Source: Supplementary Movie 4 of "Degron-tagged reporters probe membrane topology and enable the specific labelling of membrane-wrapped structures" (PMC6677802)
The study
The authors attach degrons, short motifs recognised by ubiquitin ligases, to fluorescent reporters in C. elegans embryos and mammalian cells, and test what reporter fluorescence can tell about membranes and compartments.

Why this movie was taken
It applies the approach to the nucleus. Embryos express mKate2::ZF1::LMN-1 (greyscale), a red fluorescent nuclear lamin marking the nuclear lamina and carrying the ZF1 degron. ZF1 is recognised by ZIF-1, a ubiquitin ligase adaptor reported as cytosolic and made in some embryonic cells but not others. Left: control embryo. Right: zif-1(RNAi), adaptor knocked down. Anterior is left, dorsal up. Widefield imaging, several optical sections maximum-projected; brightness on the left was adjusted frame by frame to compensate for photobleaching, so do not compare absolute brightness between panels. Each panel has its own clock (h:mm:ss), from 0 to about 21 min (left) and 22 min (right). The imaging interval for this movie is uncertain. Scale bars 20 µm.

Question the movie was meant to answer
How does the lamin signal in each nucleus behave over time and through cell divisions, and does this depend on ZIF-1?

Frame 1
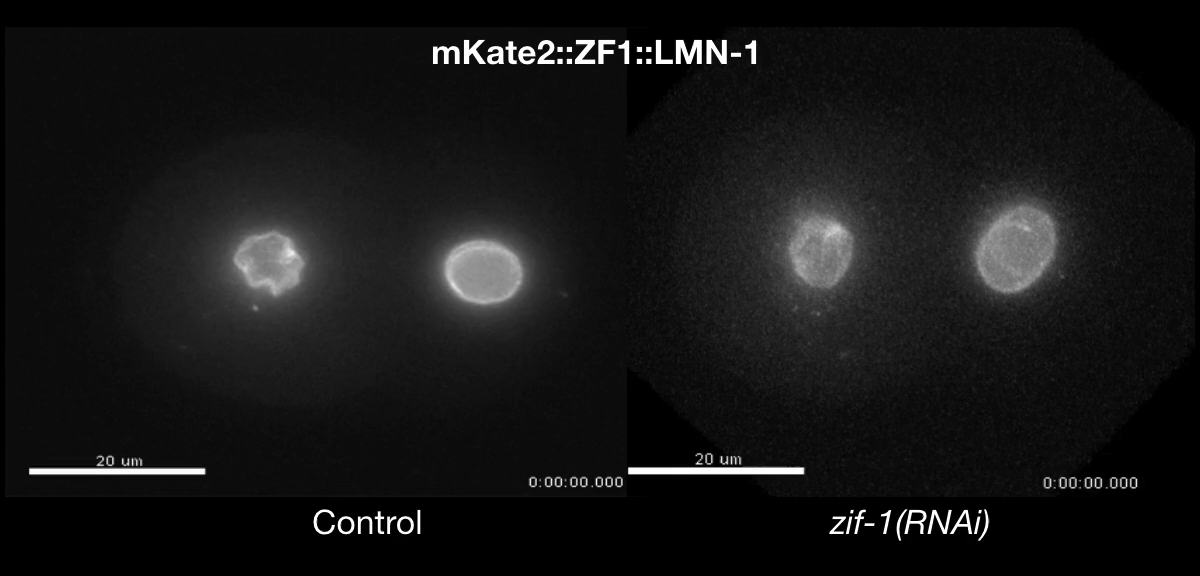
Each embryo is at the two-cell stage, with an anterior somatic cell, AB, and a posterior germline-lineage cell, P1. LMN-1, the worm's only lamin, forms a meshwork under the inner nuclear membrane, and here it outlines one nucleus per cell. In C. elegans, the envelope becomes permeable in mitosis and the lamina disassembles late compared with many animal cells, then rebuilds around the daughter chromosomes. ZIF-1 couples ZF1-tagged proteins to a ubiquitin ligase for proteasomal destruction, and earlier work places this activity in somatic cells. If the adaptor is cytosolic, an intact envelope should shield the lamin, and envelope breakdown should expose it. The experiment asks whether lamin returns to daughter nuclei after division, and whether any loss requires ZIF-1.

At time zero, AB and P1 both retain assembled lamina in both embryos, so there is no sign yet of selective loss. The control AB nucleus has a scalloped, buckled rim while P1's is smooth and round, which fits AB entering mitosis first, as it normally does; AB is probably in late prophase or prometaphase. The zif-1(RNAi) AB nucleus is smaller than P1's and shows a bright fold or indentation facing P1, perhaps at a slightly different mitotic stage. Chromosomes and spindles are unlabelled, so this staging rests on lamina shape.

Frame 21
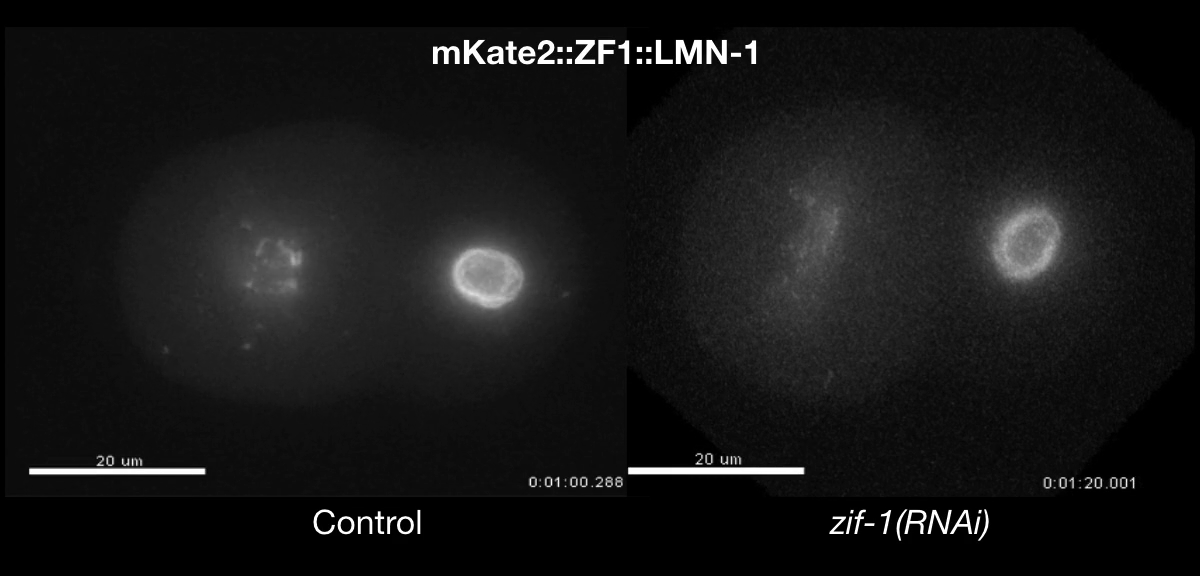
AB dismantles its lamina in both embryos, so this first loss is mitotic disassembly rather than ZIF-1-dependent destruction. The control AB nucleus shrinks within its scalloped rim until about 40 s, then by 1:00 the rim has broken into scattered remnants. The zif-1(RNAi) AB takes a different shape: its ends fade by about 40 s, leaving two side walls along a roughly dorsal-ventral axis, which collapse to a faint band and haze by 1:20. Spindle poles probably open those ends first. In the worm zygote, PLK-1 phosphorylates lamin directly to trigger its disassembly (PMC7544505), and microtubule forces may help tear the meshwork. Lamin probably disperses into the cytoplasm, where ZIF-1 could now reach it, but nothing here yet shows degradation.

P1 follows behind AB, the usual order. Its lamina stays continuous, but both P1 nuclei shrink and their rims thicken or wrinkle; in zif-1(RNAi) the interior dims relative to the rim. This suggests the P1 envelope is becoming permeable, letting the nucleus deflate and soluble lamin leak out before the meshwork comes apart.

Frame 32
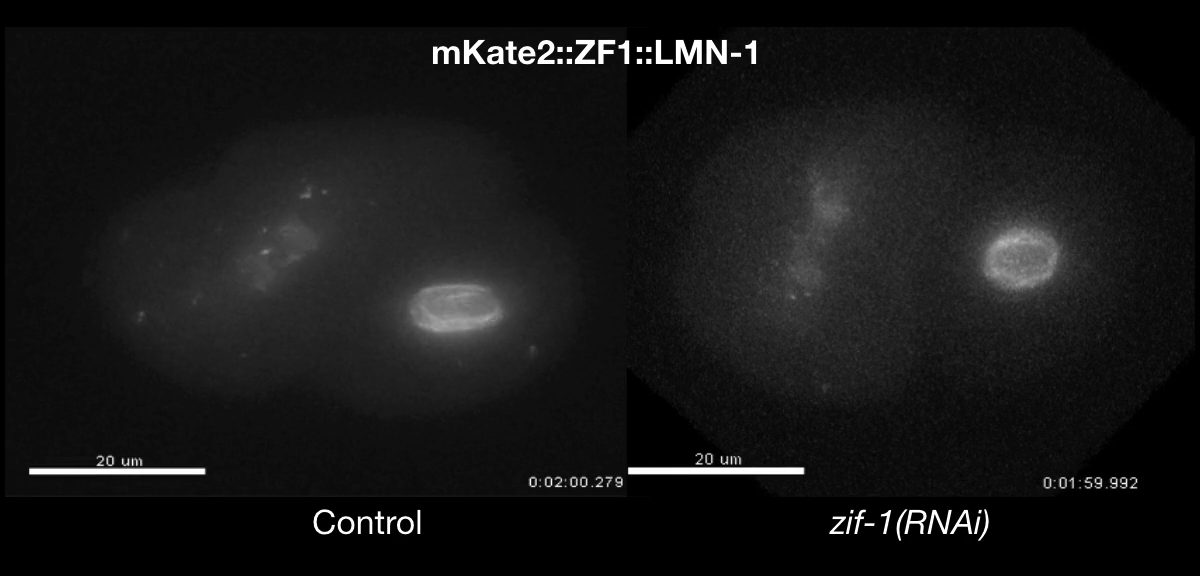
AB has probably passed through anaphase and is beginning to gather lamin onto two daughter chromosome sets. In the control, the last rim pieces scatter by 1:20, then faint clouds form along an oblique axis while AB elongates. In zif-1(RNAi), the single band resolves into two patches on a roughly dorsal-ventral line, AB's normal division axis. Chromatin is unlabelled, so these clouds could instead be lamin held in the spindle region. Both embryos form them, so a ZIF-1 effect is not yet evident; the bright control specks may be undissolved lamina fragments.

P1 still keeps a continuous lamina, but its nucleus is being reshaped. In the control it stretches and flattens along the anterior-posterior axis, with lengthwise folds; in zif-1(RNAi) its long axis changes from nearly dorsal-ventral to anterior-posterior. Centrosomes on opposite sides are probably pulling on a softened lamina along the future spindle axis, although nuclear rotation may contribute in zif-1(RNAi).

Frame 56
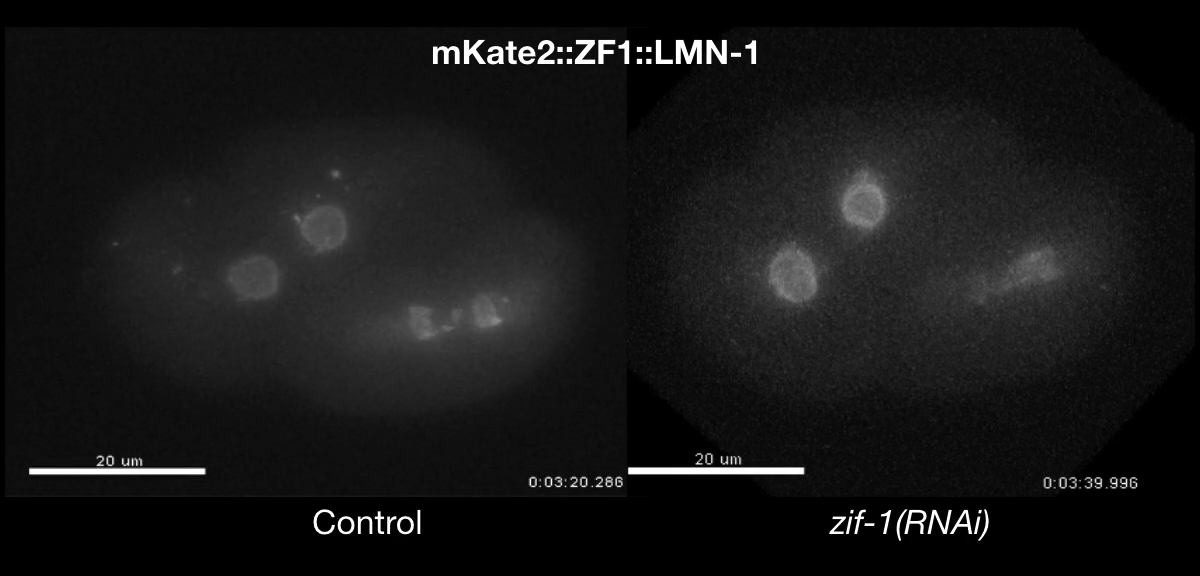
AB's daughters, ABa and ABp, have rebuilt their laminae in both embryos, confirming that the paired clouds were forming nuclei. Diffuse patches sharpen and round up by about 3:00 to 3:20, then acquire distinct rims. Lamin thus returns after this division whether or not ZIF-1 is depleted: either adaptor activity in AB is still low, or too little lamin was destroyed while exposed. Recycled lamin probably supplies much of this rapid recovery, with import adding more. The zif-1(RNAi) pair also skews from dorsal-ventral toward anterior-posterior, as AB's spindle normally does in the confining eggshell. Small specks persist near control ABp, supporting undissolved lamina.

P1 now loses its lamina, about two minutes after AB. Its side walls persist as lengthwise strips after the ends open, probably where spindle poles and microtubules penetrate. Control strips narrow at mid-length and split into two clusters by 3:20, most likely remnants drawn apart by the spindle; zif-1(RNAi) strips fade into an oblique haze, again without needing ZIF-1.

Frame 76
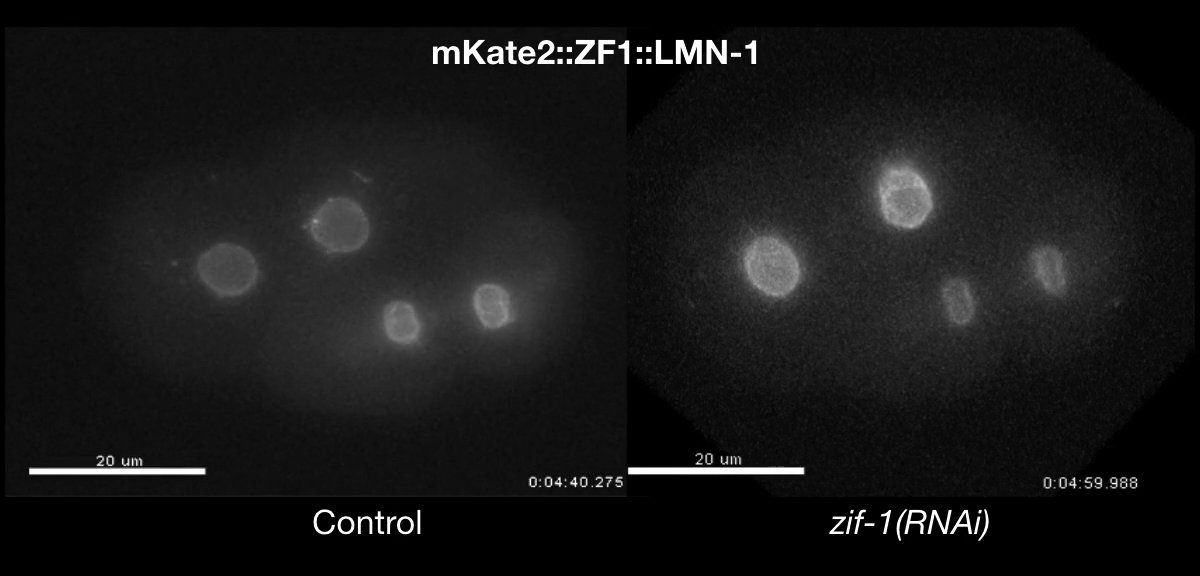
P1's daughters, EMS and P2, now rebuild their laminae, completing the four-cell set of nuclei in both embryos. In the control, the two P1 clusters move apart and become flat plates across the division axis by 4:00, then round into rimmed nuclei. They were therefore probably already lamin gathering on daughter chromosomes, not just remnants as I suggested. A thin strand between them disappears. In zif-1(RNAi), the haze resolves into faint plates from about 4:00, with EMS's appearing first, and rims form by 5:00. Reassembly again needs no ZIF-1.

ABa and ABp nuclei swell as they enter interphase, probably through import and membrane addition; zif-1(RNAi) ABp keeps a bright fold.

Within the control, AB's daughters are dimmer than EMS and P2; with ZIF-1 depleted, they are brighter. That may be the first hint of ZIF-1 removing exposed lamin in the AB lineage, but control P1 daughters are further along in reassembly, and nuclear size or depth could contribute.

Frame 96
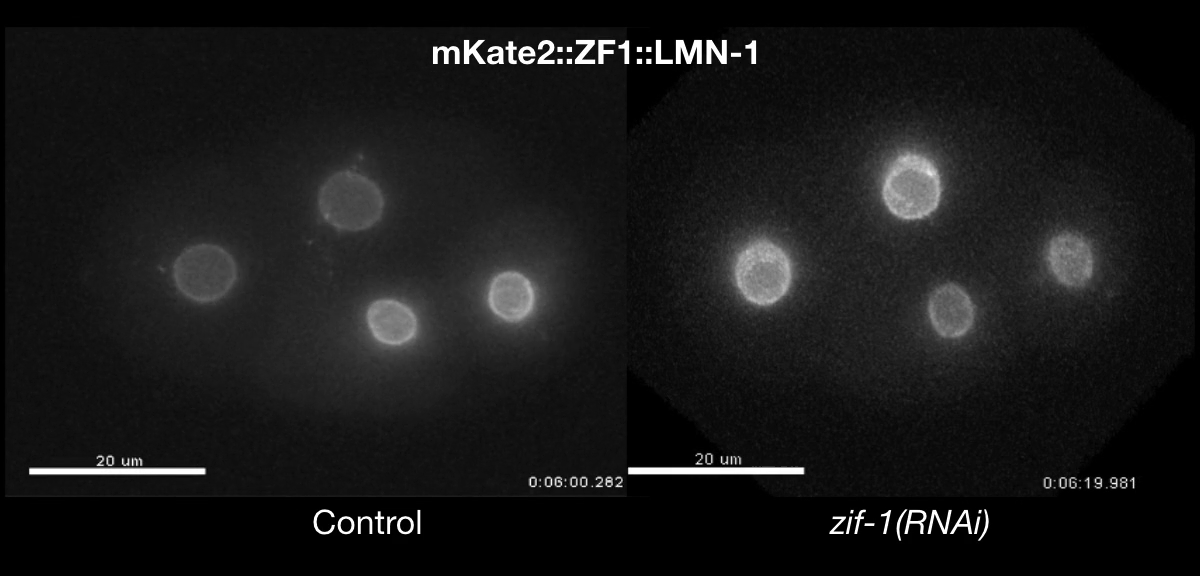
All four nuclei in each embryo are now rebuilding as interphase nuclei, with their laminae closed and expanding. Control EMS and P2 change from small, creased bodies to smooth, rimmed ovals by about 5:40. Their zif-1(RNAi) counterparts make the same change later, swelling from flat plates as their two faces separate, with P2 still the blurrier. Import through new pores probably inflates them while added lamin and membrane extend the surface. ABa and ABp grow only slightly, and the zif-1(RNAi) pair keeps a bright crescent on one side, perhaps folded or unevenly packed lamina.

The lineage difference persists: AB daughters stay dimmer than P1 daughters in the control, but brighter with ZIF-1 depleted. The zif-1(RNAi) P1 daughters have now rounded up and are still dimmer, so their delay explains the contrast less well. That favours ZIF-1 having removed some lamin in AB during mitosis, although control AB nuclei are slightly larger, which would dilute theirs. Every control nucleus keeps its rim, as expected if closed envelopes shield lamin from cytosolic ZIF-1.

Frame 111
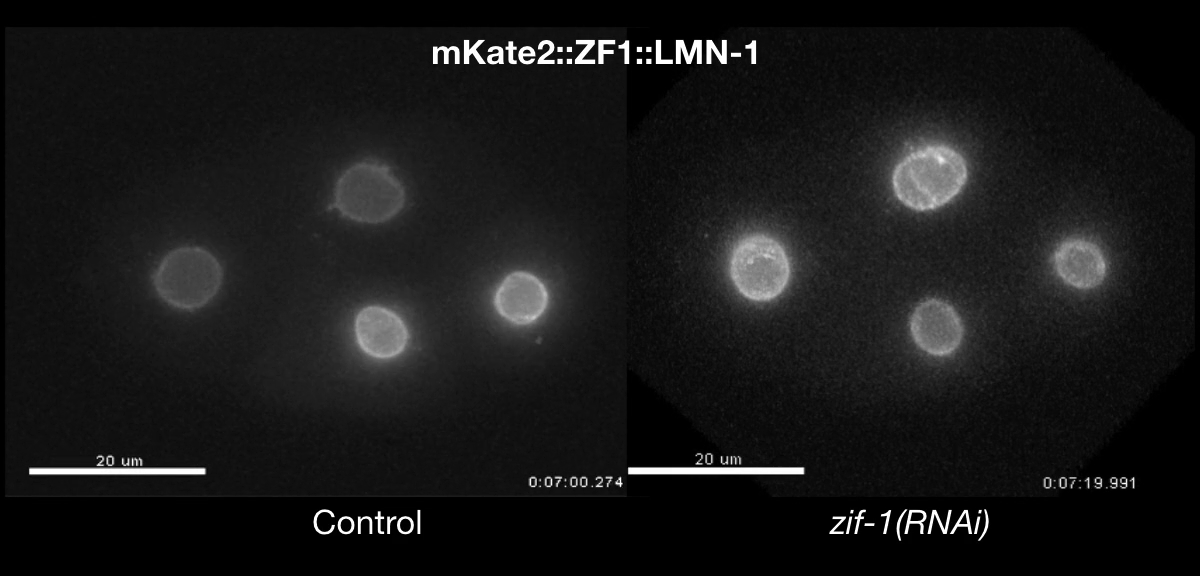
All four nuclei in each embryo remain in interphase with closed laminae. The P1 daughters are still expanding: EMS and P2 fill out in both embryos, and zif-1(RNAi) P2 gains the distinct rim it lacked, finishing its late reassembly. ABa and ABp enlarge only modestly.

The lamina of zif-1(RNAi) ABp is reshaped most. Its nucleus goes from round to an oblique oval, and the edge of its crescent becomes a line crossing the nucleus. The crescent was therefore probably a fold or indentation, now seen from another angle or drawn out, rather than simply unevenly packed lamin. ABa's crescent shrinks to short bright streaks as its surface smooths. Control ABp also widens, with small bumps on its rim. Microtubule pulling or cell movement could deform these nuclei, but neither is labelled.

The opposite lineage contrasts persist without clear further loss from control AB nuclei, consistent with removal during mitosis and protection since, though brightness adjustment could hide a slow decline.

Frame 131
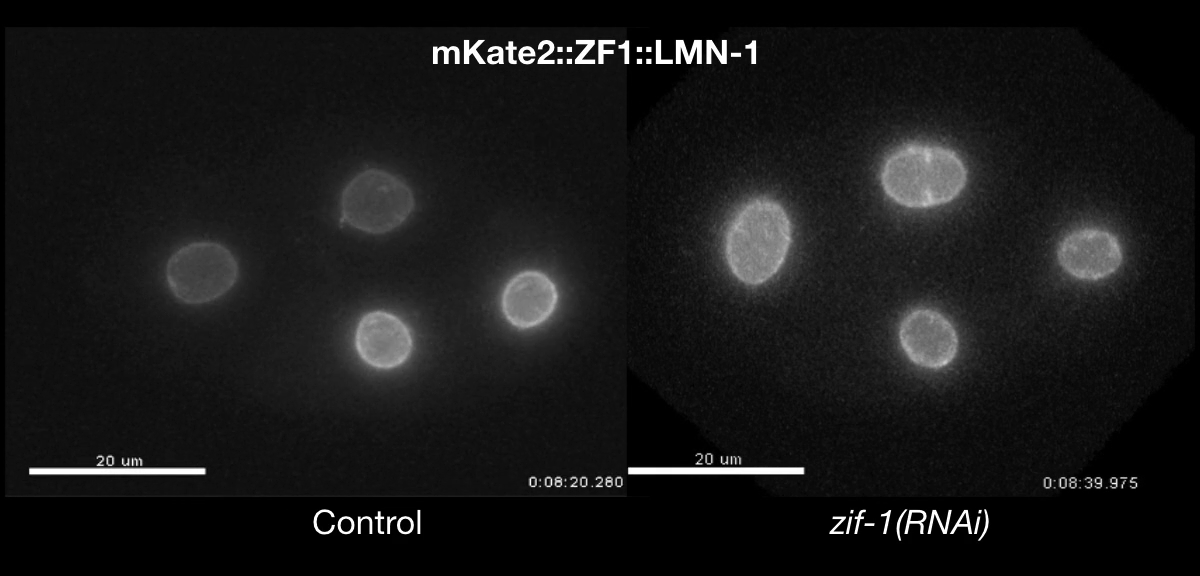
The nuclei are still in interphase with closed laminae, but in zif-1(RNAi) they now enlarge and change shape. ABa lengthens roughly dorsoventrally, mostly between 7:20 and 8:00, and its bright streaks largely vanish as the surface smooths. ABp lengthens along the anterior-posterior axis, and P2 follows by 8:40. Centrosomes moving to opposite sides, with their microtubules pulling on the nuclei, could explain this stretching; neither is labelled, and nuclear rotation could contribute.

The line crossing ABp fades in the middle, leaving two short bright marks opposite each other at a slight waist. This fits a shallow groove encircling the nucleus, supporting the fold interpretation. Unfolding probably frees stored lamina as import swells the nucleus.

The control changes less: ABa becomes slightly oval, and ABp keeps a small point on its rim. Its AB nuclei remain dimmer than EMS and P2 but keep complete rims, so ZIF-1 still causes no obvious lamina loss while envelopes are closed.

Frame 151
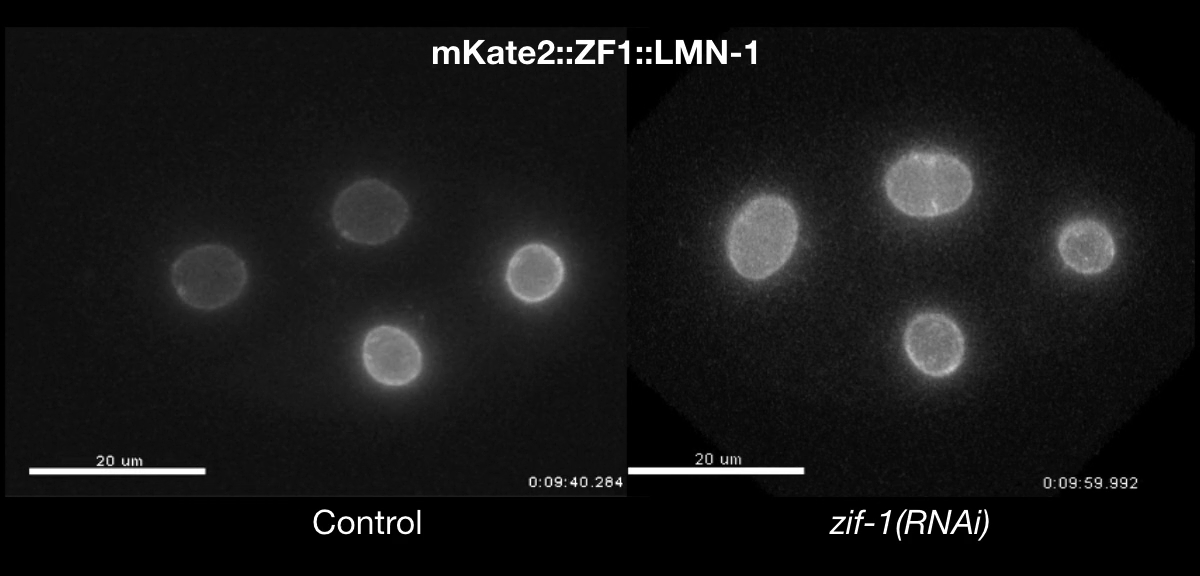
All nuclei remain in interphase with closed laminae, and the AB daughters keep swelling as the next mitosis approaches. Control ABa and ABp enlarge modestly and become smooth ovals; the point on ABp's rim is gone by 9:00, leaving a few small specks at that edge. With ZIF-1 depleted, ABa broadens and ABp's waist fills out. ABp's upper groove mark fades while the lower one persists, as expected if a fold is opening under import-driven swelling.

The zif-1(RNAi) P2 nucleus changes from oval to nearly round by about 9:20. Either pulling on it relaxed or the nucleus turned; the lamina alone cannot tell which.

AB daughters dim relative to EMS and P2 in both embryos, since EMS and P2 still gain lamin, so this relative change does not report ZIF-1. More telling, the summed signal of control ABa and ABp falls by roughly a tenth while the zif-1(RNAi) pair's stays level. That may be slow ZIF-1-dependent loss, either of lamin awaiting import or of lamin turning over from the nucleus, though focus and brightness adjustment could contribute. Continuous rims still argue against rapid destruction of assembled lamina.

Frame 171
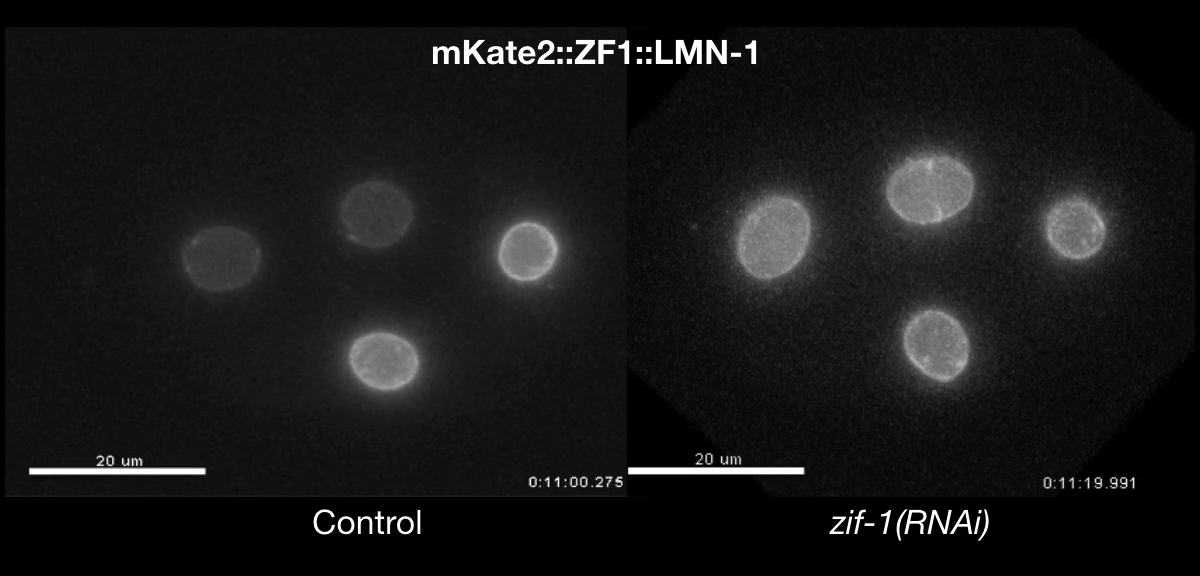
EMS in the control is probably preparing its spindle axis while still in interphase or early prophase. Its nucleus changes from an oblique oval to one stretched along the anterior-posterior axis by about 10:40, with its lamina intact. In normal embryos, P2 signals orient EMS's centrosomes along this axis; pulling by their microtubules or nuclear rotation could do this here, but neither is labelled. The zif-1(RNAi) EMS nucleus also enlarges and lengthens, but stays oblique.

AB daughters dim further relative to EMS and P2 in both embryos, because EMS and P2 are still filling. However, the summed signal of control ABa and ABp drops by about another tenth, while the zif-1(RNAi) pair loses only a few per cent. Spreading over a larger surface cannot lower a summed signal, so slow ZIF-1-dependent loss fits better, although the difference is small and early leakage before mitosis could contribute. Control rims remain closed, so this is not yet breakdown.

The upper groove mark in zif-1(RNAi) ABp is clear again opposite the lower one, so the fold persists rather than opening steadily as I suggested.

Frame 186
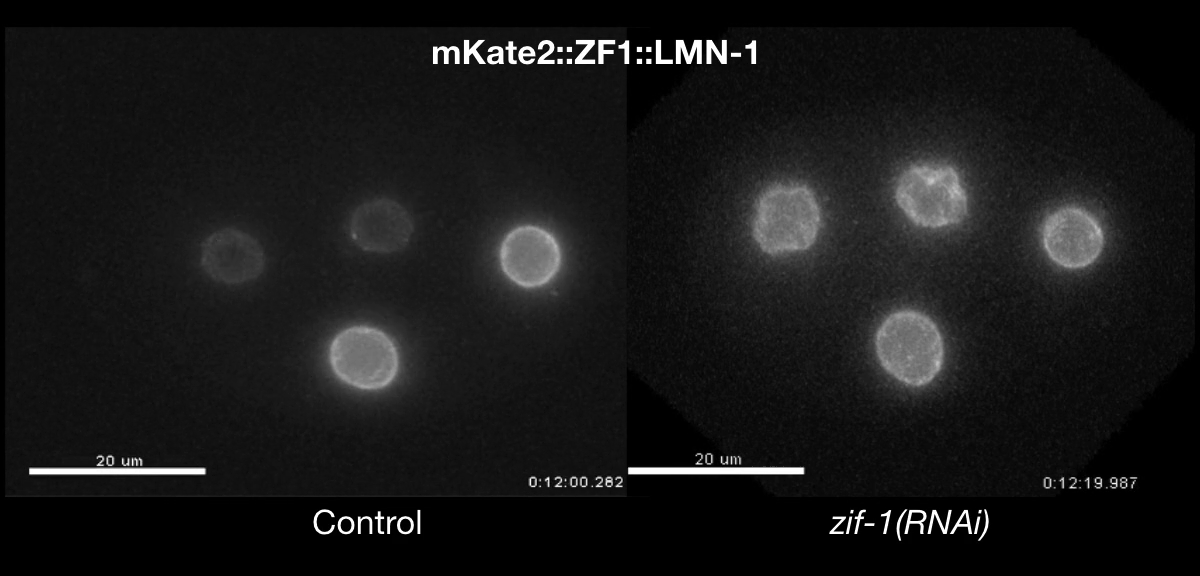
ABa and ABp enter mitosis together in both embryos, ahead of EMS and P2. Control ABa and ABp begin shrinking by about 11:20 and lose roughly a quarter to a third of their projected area by 12:00. With ZIF-1 depleted, ABp shortens and wrinkles at about 11:40, as ABa begins to crease; by 12:20 both are smaller and scalloped like control AB at time zero. The envelopes are probably becoming permeable, so the nuclei deflate and a meshwork too large for them buckles, while spindle microtubules may also dent it. Full breakdown has not occurred.

Nuclear lamin drops as the nuclei deflate in both embryos, by about a third in the control and a quarter with ZIF-1 depleted, and the rims dim by similar small proportions. Leakage of soluble lamin alone could therefore explain most of this step. ZIF-1 may be destroying what leaks from the control nuclei, but the earlier stage of the zif-1(RNAi) pair prevents a firm comparison.

EMS and P2 keep smooth, closed laminae. Control EMS fills out and becomes slightly rounder, so its anterior-posterior stretch was partly transient and weaker evidence for spindle orientation than I suggested.

